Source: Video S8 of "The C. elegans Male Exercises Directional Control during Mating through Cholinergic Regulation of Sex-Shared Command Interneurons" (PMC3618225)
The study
The authors use laser cell ablation, optogenetics and mutants to ask which neurons and neurotransmitter receptors control the direction of a male's movement when he touches a mate with his tail and searches her surface for the vulva.

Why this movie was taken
It belongs to mating assays of males lacking acetylcholine receptor subunit genes. The male is an unc-29; acr-16 acr-18 triple mutant, with unc-29 restored in body wall muscle by a transgene (rgIs1). In these assays a virgin 1-day-old adult male is placed on a small bacterial lawn with five sluggish unc-64; lite-1 virgin adult hermaphrodites and recorded for up to 15 min. Single-panel greyscale view without fluorescence. A clock is printed in yellow (hours:minutes:seconds); it reads 1 min 9.381 s in the first frame but 18.960 s in the last, so the file probably joins separate recordings. No scale bar is visible; hermaphrodites average 1044 µm long.

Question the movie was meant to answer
How does a male of this genotype move, and keep or lose tail contact, when he meets a hermaphrodite?

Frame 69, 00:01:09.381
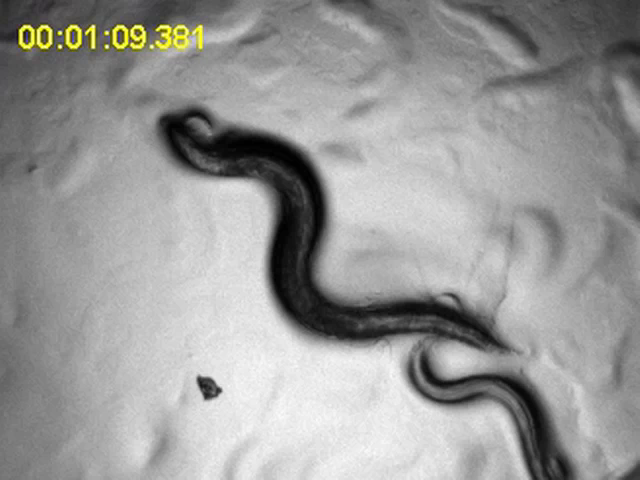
The system is a mating circuit that turns touch by the male's tail into body movement. In wild-type males, sensory rays in the tail fan detect a mate. The male then presses his tail's ventral side against her and backs along her body, turning at her ends and stopping at the vulva. Sex-shared command interneurons set forward or backward drive, and cholinergic motor neurons excite the body wall muscle.

This male lacks three acetylcholine receptor subunits, UNC-29, ACR-16 and ACR-18, but UNC-29 is restored in body wall muscle. The movie therefore asks how he moves and holds contact when UNC-29 is missing outside muscle. ACR-16 normally also works in muscle, so weak contraction could still contribute, although loss of ACR-16 alone leaves crawling speed normal (PMC9632837). The hermaphrodite's unc-64 (syntaxin) mutation slows her transmitter release, so she should move little herself.

The pair is now at close quarters. The thick-bodied hermaphrodite lies in a sinusoidal posture, her whip-like tail beside the slender male. One end of him bends sharply against her posterior body. I cannot tell from this frame whether that end is head or tail, so mating contact is not established. The male's bends show that his muscles can contract, but one frame cannot give his direction.

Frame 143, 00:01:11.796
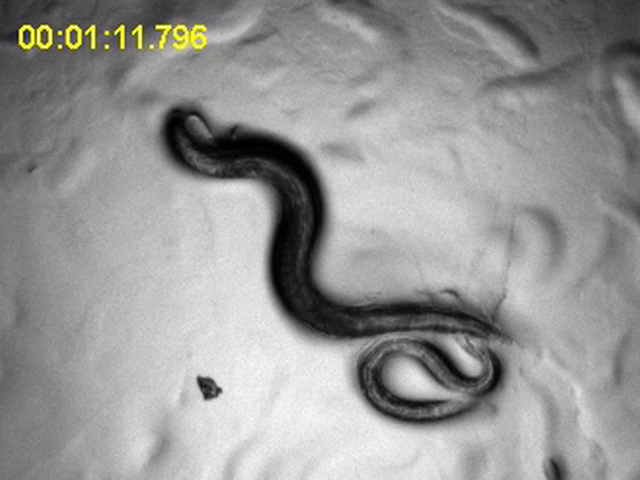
The male is backing fast, tail first, along the hermaphrodite's posterior. His leading end carries a dark central streak that runs into a pale, flared tip, as spicules and tail fan would, so it is most likely his tail. His trailing end is plain and smooth, as a head should be. Taking her as about 1 mm, his head is drawn in by roughly 500 µm, about 200 µm/s, so his circuits can generate strong backward drive without UNC-29 outside muscle.

His tail slides along her side toward her tail tip, and from about 1:10.7 it hooks back against her while the rest of his body piles into a coil. The hook looks like the ventral curl that wild-type males use to turn, but it forms before his tail passes her tip. Males lacking unc-29 altogether also turn early and struggle to keep the tail's ventral side on her (PMC2715377), although here muscle UNC-29 is restored.

The authors label this clip "Contact Response Defective". These seconds do not show a touch being ignored. They show backing that ends in a curled, stalled tail, so the defect may lie in keeping the response going. His deep, smooth bends argue against a gross muscle failure.

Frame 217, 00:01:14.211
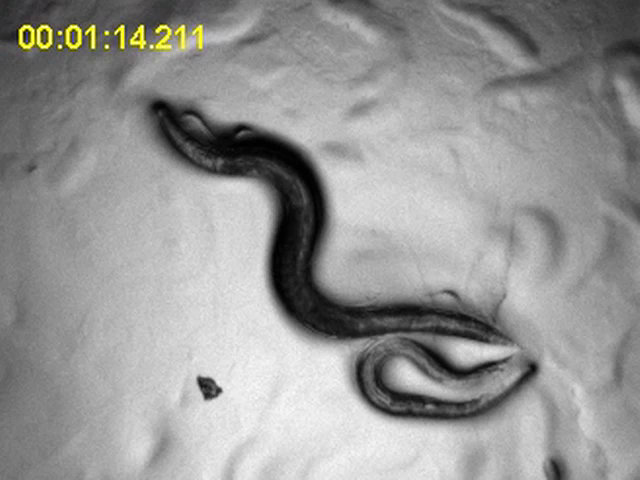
The male stops backing and his drive swings slowly toward forward movement. For about the first half second he hardly moves, with his tail still hooked beside the hermaphrodite's tail. His smooth head end, which trailed before, then extends past his own coil, by about 120 µm over the interval, or roughly 50 µm/s. In the second half his tail unhooks from her and straightens. His middle loop stays in place, so much of the change is local bending at the two ends rather than whole-body crawling.

A wild-type male whose tail is touching a mate should keep backing or complete his turn. This male instead lets the tail curl relax and begins to reverse direction. Weak cholinergic drive onto the backward command interneurons could fail to hold the backward state, but loss of good ray contact at her thin tail could do the same. His tail ends close to her tail tip with no firm apposition that I can see.

The hermaphrodite slowly uncurls her head while her posterior barely moves, consistent with her reduced transmitter release, so the changed contact comes mainly from him.

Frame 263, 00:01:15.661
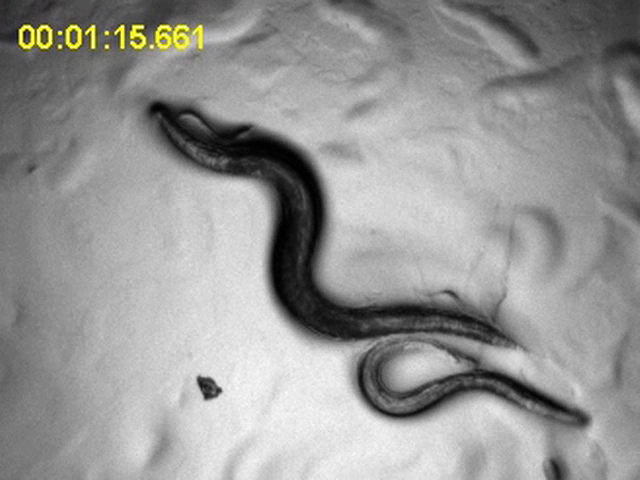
The male crawls forward, away from his mate. His smooth, bluntly tapered head swings clear of the hermaphrodite's tail and extends into open lawn, mostly in the first 0.8 s, then advances more slowly as his body feeds round the standing loop. It covers about 150 µm in 1.45 s, roughly 100 µm/s. His other end, ragged in outline as a tail fan would be, withdraws from her tail tip and finishes against his own body.

He therefore began a contact response but failed to sustain it at her tail. Weakened cholinergic drive onto the backward command interneurons would fit, letting forward drive win, though loss of touch input could do the same. His forward crawling shows that the muscles and the forward circuit work. She barely moves, so the separation comes from him.

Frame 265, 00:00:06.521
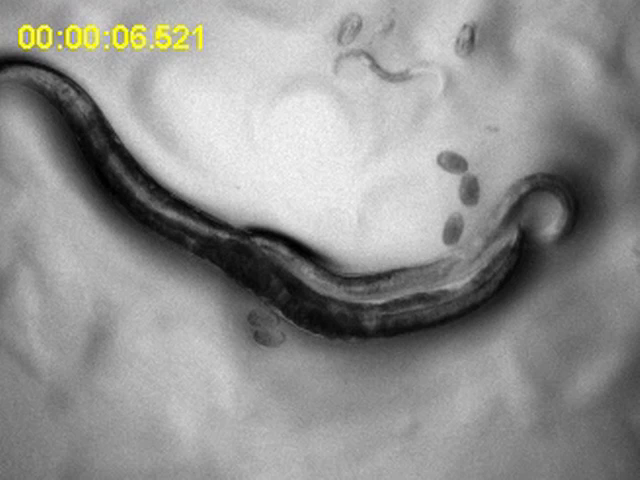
This is a separate recording, as the clock has restarted, so the male's position does not follow from his withdrawal in the first one. No movement can be read across the cut.

Here the slender, paler male lies lengthwise along a thick, dark hermaphrodite, from about her mid-body to one tapered end, where he extends past her tip and curls into a tight hook. The hooked free end is narrow and smooth and touches nothing, so it is probably his head making a deep bend. His other end lies flush against her mid-body, where a male's tail would sit during scanning. The ray fan is not resolved, so a tail hook that has overshot her end is not excluded by this frame alone. Either way, the strong local bend shows that his body wall muscle can contract.

Eggs lie on the lawn, some beside her mid-body opposite him. If freshly laid, they would suggest that her vulva faces away from him, but that is a guess.

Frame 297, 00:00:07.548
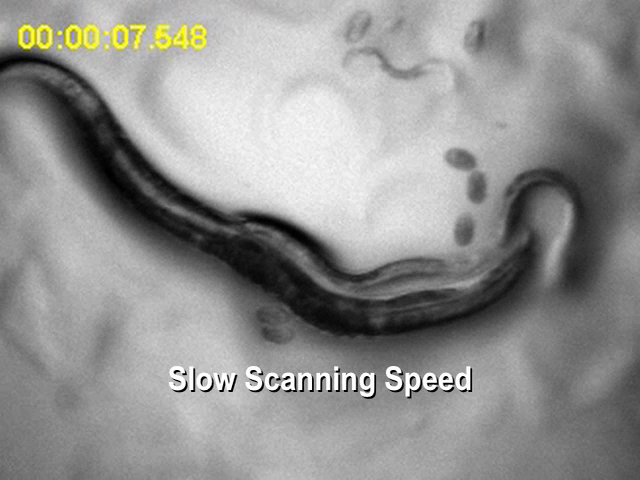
The male is probably scanning backward very slowly, with his tail against her mid-body and his head at the free end. The authors label this clip "Slow Scanning Speed". Measured against the hermaphrodite and the eggs, his mid-body end creeps about 30 µm in 1 s, taking her as about 1 mm long. The wild-type male in the paper's companion movie scans at roughly 250 µm/s. Meanwhile his free end opens from a tight hook and swings outward past her tip, mostly in the second half, which looks like a searching head. The ray fan itself is not resolved.

Contact therefore appears to hold while propulsion lags. That would fit weak cholinergic drive onto backward command interneurons without neuronal UNC-29 and ACR-18. Loss of muscle ACR-16 could also slow him, although worms lacking only ACR-16 crawl at normal speed (PMC9632837). The strong head bend argues only against gross weakness. She stays nearly still, so the slowness is his.

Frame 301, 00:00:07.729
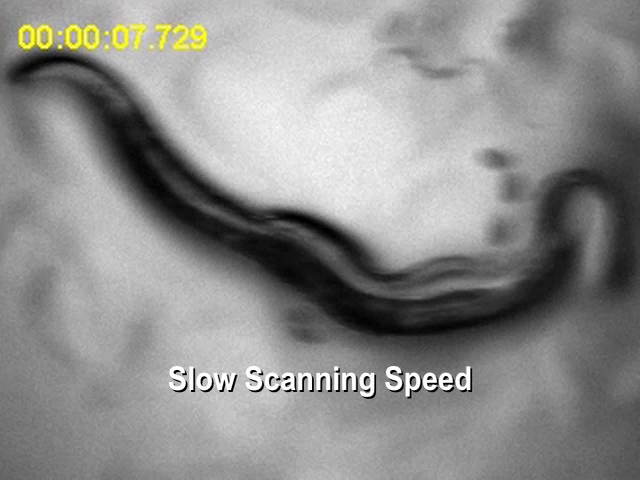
The pair holds its arrangement over these 0.18 s, with the male's probable tail still at her mid-body and his free end still hooked beyond her tip. Both worms shift together with the eggs on the lawn, so this is the stage moving, and the blur is a change of focus. Any backing by the male is under about 10 µm and close to what the blur could hide. That fits the slow scanning noted before, but the interval is too short to add a speed or to call it a pause.

The hermaphrodite's far end is now in view. A paler stretch there gives way to darker body, as a pharynx does to intestine, so this is probably her head. If so, the male lies along her posterior half and has been creeping toward her head. His probable tail sits about halfway along her, near the level of the vulva, but I cannot tell whether he is on the vulval side. Slow backing there could therefore partly reflect vulval cues as well as weak cholinergic drive.

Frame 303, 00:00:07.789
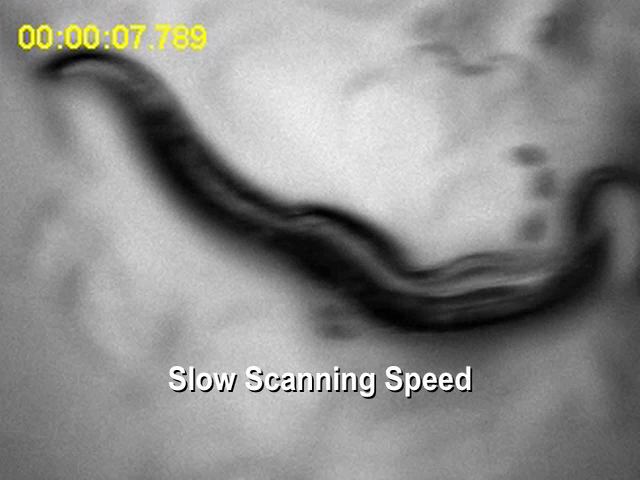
Neither worm visibly changes over this 0.06 s. The male's probable tail stays at the same place on the hermaphrodite's mid-body, and his free end keeps its bend beyond her tip. The pair moves with the eggs on the lawn, so the shift comes from the stage. The interval is too brief to reveal slow backing, and it neither strengthens nor weakens the case for weak cholinergic drive. It shows only that contact has not been lost.

The hermaphrodite's far end supports the earlier reading that it is her head: pale tissue, probably pharynx, gives way quite sharply to dark tissue, probably intestine. That leaves the male along her posterior half, with much of her anterior body still ahead of his tail if he keeps backing. His tail fan remains unresolved, so I cannot tell whether his rays are pressed flat against her or whether he is near her vulva.

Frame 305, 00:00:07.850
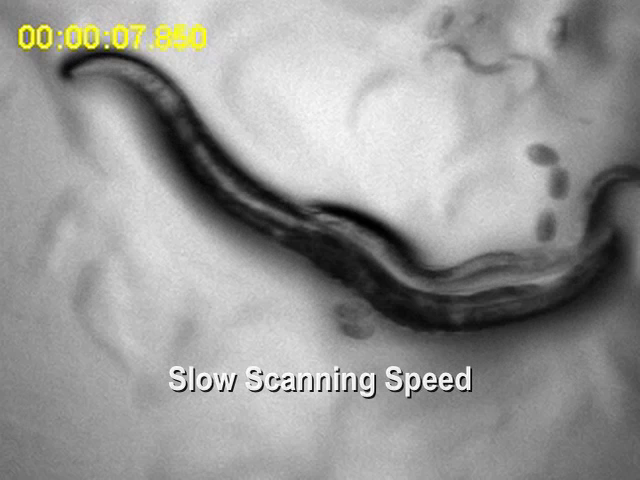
The pair stays locked in the same arrangement over these 0.06 s. The male's mid-body end and the hermaphrodite move almost exactly with the eggs beside them, so the stage accounts for the shift and any slow backing is too small to see.

Sharper focus does strengthen the anatomy. Where the male's end lies flush against her mid-body, a few fine streaks cross the boundary, as rays or fan edge might. This supports reading that end as his tail held in contact, though individual rays cannot be counted. In her free end, a pale, granular anterior stretch ends at dark tissue that continues as two bands flanking a lighter strip, which fits pharynx leading into intestine.

The touch that should sustain backward drive therefore probably persists. That makes loss of contact an unlikely cause of the slow scanning here, but it cannot separate weak drive to the backward circuit from reduced muscle response.

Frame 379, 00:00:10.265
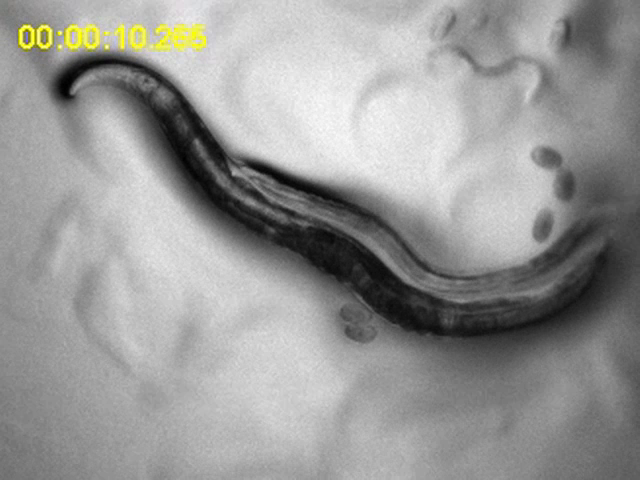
The male is now clearly scanning backward. His tail slides along the hermaphrodite toward her probable head while his head end is drawn in from beyond her tail tip and comes to lie nearly parallel to her posterior. Because both ends move the same way relative to the eggs, this is whole-body backing, which firms up the earlier head and tail assignment. His tail edge stays flush against her throughout, so touch probably keeps driving the backward command circuit without UNC-29 outside muscle.

Taking her as about 1 mm long, he covers roughly 130 µm in 2.4 s, or about 55 µm/s. He speeds up steadily, from about 20 µm/s at the start to 40–60 in the middle and 90–100 at the end, so about half the distance is gained in the last 0.85 s. Even that peak is well below the roughly 250 µm/s of the paper's wild-type example. This fits backward drive that is present but weak and slow to build, though reduced muscle response from missing ACR-16 could contribute.

He has passed her mid-body without stopping. That makes the vulva less likely to lie on his side, but earlier slowing by vulval cues remains possible.

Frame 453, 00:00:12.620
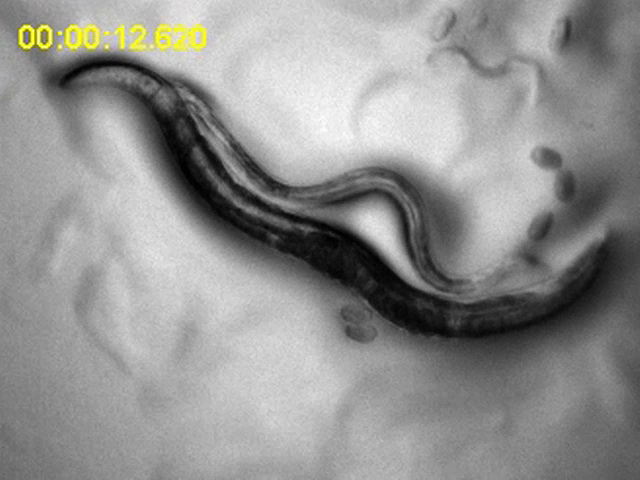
The male keeps scanning backward and now propels himself with a deep mid-body bend. His tail edge slides along the hermaphrodite to near the pharynx–intestine boundary in her head region, while his own head is drawn forward along her posterior. The bend opens while his tail keeps advancing, and his body feeds through an arch that stays roughly in place on the lawn. That is how a bend looks when it passes from tail toward head along a backing worm.

Taking her as about 1 mm, he covers roughly 160 µm in 2.4 s. He holds about 60–80 µm/s for most of the interval and eases to about 50 at the end, so the earlier acceleration has not continued. Tail contact appears to hold even as his mid-body lifts away from her side, so the appositional posture is kept separately from the propulsive bend. The backward circuit can therefore sustain movement without UNC-29 outside muscle, though it probably gets weaker or fluctuating drive. The deep bend makes gross muscle weakness less likely, but a milder contribution from missing ACR-16 remains possible.

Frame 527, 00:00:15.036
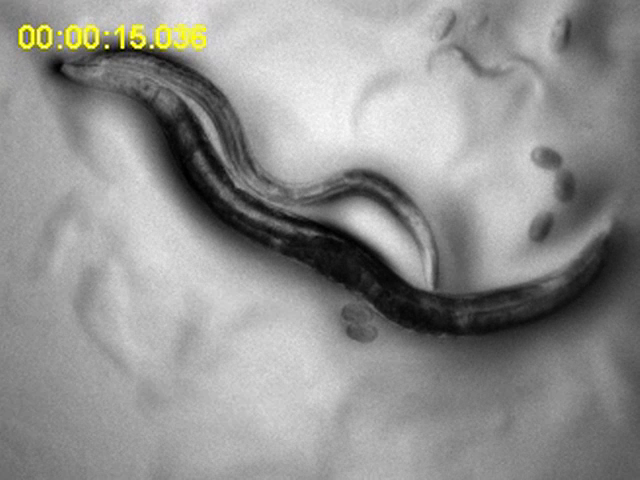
The male keeps scanning backward and brings his tail almost to the hermaphrodite's nose, the end of this side of her body. His body follows her anterior flank while his head is drawn along behind, so the whole animal is still moving. The tail covers roughly 150 µm in 2.4 s, about 60 µm/s on average, but unevenly. It slows to about 30 µm/s until about 13.4 s, then his body surges at roughly 70–100 µm/s until about 14.7 s, and slows again as his tail nears her nose. Backward drive is therefore sustained without UNC-29 outside muscle, but it fluctuates.

The mid-body arch stays nearly fixed on the lawn as he feeds through it, and now lies close behind his head, supporting the tail-to-head bend wave noted before. His head sweeps onto her body and then back to her edge, so head bending continues alongside backing.

Her nose straightens, mostly in the first 1.2 s; his tail may push it, or she may move it herself. Wild-type males would now curl the tail ventrally around her end. I see no such turn yet, and the flattened fan remains unresolved.

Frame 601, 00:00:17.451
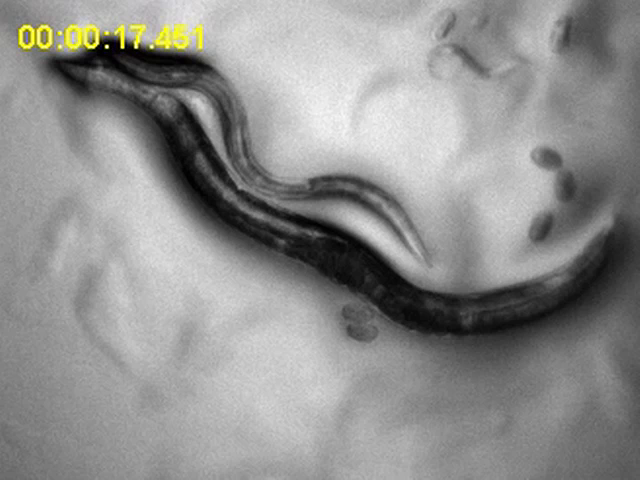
The male slows sharply at the hermaphrodite's nose, where a wild-type male would turn. A sharp internal tissue boundary in his mid-body still slides tailward, but only about 60 µm in 2.4 s. That is roughly 25 µm/s, against about 60 before, with no reversal to forward crawling. It falls to about 15–20 µm/s near 16.7 s and picks up again in the last 0.3 s. His head draws back a similar distance and lifts clear of her side as his anterior bend relaxes.

The bending has moved toward his tail: his posterior body bows away from her anterior flank and the gap there widens. His tail region darkens beside her nose, and at the end a dark edge reaches slightly past her tip. This could be the start of a ventral curl around her end, which would make slowing a normal part of turning; the wild-type male in the paper's companion movie also slows at his mate's nose, though for only about 1 s. It could also be a tail stalled against or overshooting her nose, with his body piling into a bend behind it. The fan is not resolved, so I cannot say whether his rays still touch her. Weak backward drive remains a plausible contributor, but slowing here is not specific evidence for it.

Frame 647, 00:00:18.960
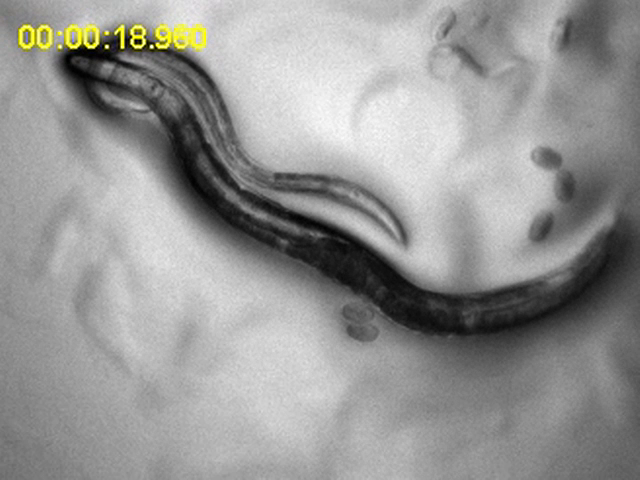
The male turns around the hermaphrodite's head, so backing carries him from one side of her to the other. From about 17.8 s, a curved edge, probably his tail, emerges on her far side and lengthens until it reaches opposite her rear pharynx. Her terminal bulb is in focus, confirming her head. The turn makes the stalled or overshooting tail I considered earlier unlikely; his slowing was probably mostly part of turning. It was a slow turn, though: about 3 s passed between his tail nearing her nose and its appearing on the far side, against about 1 s in the paper's wild-type example.

His mid-body tissue boundary slides tailward about 55 µm in 1.5 s, near 35 µm/s, faster than the approach to the turn but still slower than his earlier scanning. Meanwhile his posterior bow closes against her flank, probably helping feed the tail around.

In wild-type males, ray input and male-specific serotonergic motor neurons promote this ventral curl (PMC8374539). Here it does not need UNC-29 outside muscle, ACR-16 or ACR-18, so the deficit looks more like speed than ability to turn. The fan remains unresolved, so firm apposition on her far side is not established.

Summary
A male's tail rays detect a mate. His mating circuit then keeps his tail on her while command interneurons and cholinergic motor neurons drive him backward. This male lacks UNC-29 outside body wall muscle and lacks ACR-16 and ACR-18 altogether.

In the first recording (1:09.4–1:15.7), he backs fast along the hermaphrodite's posterior, his head drawn in at roughly 200 µm/s (taking her as 1 mm long). His tail hooks and stalls beside her tail tip, then uncurls, and he crawls forward into open lawn. The leading end of the first run is most likely his tail, by its streaked, flared tip.

In the second recording (6.5–19.0 s), he scans backward from her mid-body to her nose. He creeps at about 30 µm/s at first, speeds up to about 90–100 by 10.2 s, and averages about 55–70 µm/s (7.85–15.0 s). A deep bend passes from his tail toward his head, and his tail appears to keep contact. He slows to about 25 µm/s at her nose, then turns around it, his tail appearing on her far side from about 17.8 s. She stays mostly still, so he drives these changes. The defect therefore looks like unreliable or weak backward drive, not paralysis.

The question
The movie answers partly. Males of this genotype can begin backing but lose a mate within seconds (1:09.381 to 1:15.661), or keep tail contact, back slowly and turn (7.789, 12.620 and 18.960). The second outcome is clear because both of his ends move the same way relative to the eggs. The first is less certain, because firm apposition is not resolved.

No wild-type male appears here, but the one in the paper's companion movie scans at roughly 250 µm/s and takes about 1 s, not 3, to bring his tail around her nose. That supports the authors' "slow" label, with one male on each side. Two clips, possibly of different males, give no frequencies. Weak neuronal cholinergic drive fits both. Missing muscle ACR-16 could contribute, although loss of ACR-16 alone spares crawling speed (PMC9632837). The movie cannot identify the neurons.

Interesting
1. His tail seems to stay on her while his mid-body arches away (12.620). Tail apposition may be controlled separately from the propulsive bend. I am moderately sure of the posture, less of the mechanism. Tracking fan contact and body curvature at high magnification, while inhibiting the A-type backward motor neurons, would test it.

2. Scanning builds from about 20–30 to 90–100 µm/s over 2–3 s, then fluctuates between about 30 and 100 (6.5–15.0 s), yet backing in the first recording was fast at once. Backward drive may be erratic rather than uniformly low when receptors are missing, or vulval cues may have held him near mid-body. I am sure of the uneven speed and unsure of its cause. Calcium imaging of AVA during scanning, with vulvaless mates, could separate these.

3. He slows at her nose, yet completes the visible turn onto her far side (15.0–19.0 s). Slowing there is normal, but he takes about three times as long as the wild-type example, so these receptors may set the pace of turning more than the ability to turn. Confidence is moderate, from one turn. Turn success and duration should be scored in many males, with neuronal or muscle-specific receptor rescue.

